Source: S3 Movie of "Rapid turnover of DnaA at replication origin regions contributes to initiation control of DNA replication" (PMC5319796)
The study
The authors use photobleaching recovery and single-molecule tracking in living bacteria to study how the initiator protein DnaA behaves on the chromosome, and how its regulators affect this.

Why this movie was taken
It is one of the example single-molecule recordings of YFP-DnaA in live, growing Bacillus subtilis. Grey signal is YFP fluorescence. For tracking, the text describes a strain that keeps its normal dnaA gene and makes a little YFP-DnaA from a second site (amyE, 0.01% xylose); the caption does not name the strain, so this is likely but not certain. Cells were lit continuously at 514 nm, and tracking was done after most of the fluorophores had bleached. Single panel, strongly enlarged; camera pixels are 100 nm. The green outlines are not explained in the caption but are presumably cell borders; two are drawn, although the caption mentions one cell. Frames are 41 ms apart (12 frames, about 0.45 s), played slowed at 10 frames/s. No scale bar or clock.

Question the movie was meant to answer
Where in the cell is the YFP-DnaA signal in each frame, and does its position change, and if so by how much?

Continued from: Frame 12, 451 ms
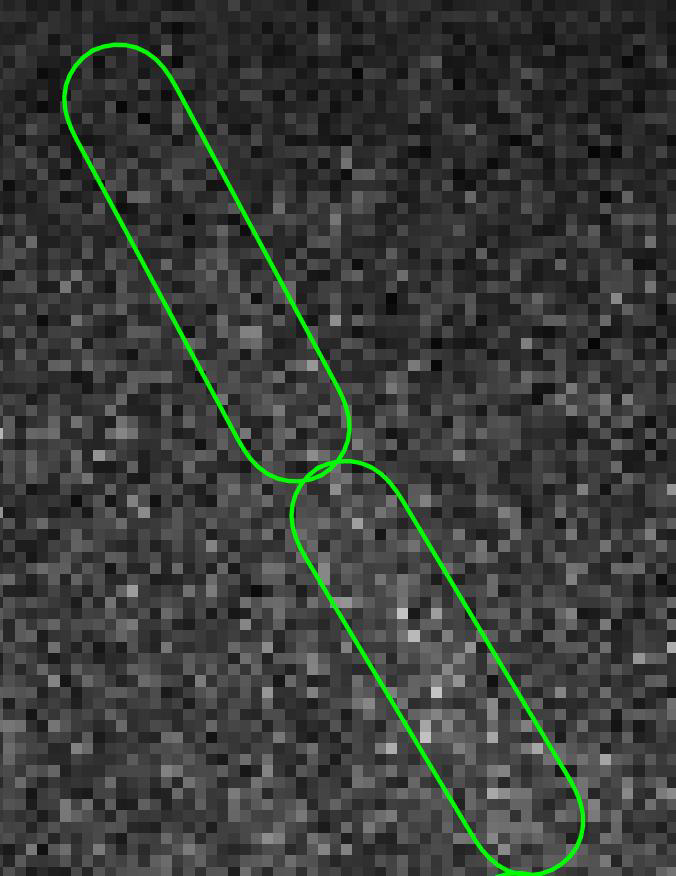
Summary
DnaA starts replication by assembling on DnaA-boxes at oriC. It also binds other chromosomal sites, and regulators such as Soj, YabA and SirA control it. Most of the YFP was probably bleached first, so that single molecules can be followed: a DNA-bound one should be nearly still, while free DnaA, at about 0.5 µm²/s (PMC6200787), should step 0.2-0.3 µm per frame.

At 0 ms neither cell held a convincing single molecule. At 41 ms a YFP-DnaA molecule, or possibly a few, became visible in the upper cell. It kept to one neighbourhood in every frame to 410 ms. It crept about 0.1 µm away from the junction pole by 205 ms and returned by 287 ms. Its steps correspond to roughly 0.01-0.02 µm²/s, error included, like a DNA-bound protein. A second, diffuse patch stood out near the junction pole at 164 ms, perhaps a mobile YFP-DnaA. The held molecule's light dropped to about two fifths at 410 ms and was gone from the whole cell at 451 ms, so the YFP most likely went dark, by bleaching or blinking. The visible dwell of about 330-370 ms is a lower limit on binding. The lower cell showed only steady diffuse haze, which may be unbleached YFP-DnaA or autofluorescence.

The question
The movie answers this clearly for position and only partly for cause. YFP-DnaA forms one spot in the upper cell, 1.4-1.5 µm from the junction pole and 0.25-0.3 µm off the long axis, from 41 to 410 ms. No spot is convincing at 0 or 451 ms. Between frames its centre moves by about 0.02-0.07 µm, most at 246 and 287 ms, and all positions lie within roughly 0.1 µm of one another. The smallest steps are within localisation error. At 164 ms faint light also lies near the junction pole, without forming a spot. The frames at 41, 205, 287 and 369 ms show the confinement. Companion recordings of mobile YFP-DnaA show steps of several tenths of a micrometre, so this molecule is far less mobile. Binding is inferred, and neither oriC nor DNA is marked.

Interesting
1. DnaA is held close to the cell's side rather than on its axis. The site could be peripheral nucleoid DNA, or DnaA could be near the membrane; in *E. coli*, acidic phospholipids affect DnaA's nucleotide state (PMC3645759). Confidence is low, because the outline may be misplaced and this is one spot. Test: map many tracks against labelled oriC, DNA and membrane, including a DNA-binding mutant.

2. A faint patch stands out inside the junction pole at 164 ms, when the held molecule is at its dimmest before the end, and has faded by 205 ms. A second, mobile DnaA that emitted briefly is likeliest; a visit there by the first molecule is possible but would need a return to the same site. I am confident of the patch, not its cause. Test: two-spot fitting, bleaching-step counts and shorter exposures.

3. The molecule appears already nearly immobile at 41 ms, with no track leading to it. YFP may have left a dark state while bound, or DnaA may have arrived from out of focus. I am confident of the appearance, not its cause. Test: photoactivatable DnaA with stroboscopic illumination, comparing fixed and live cells.

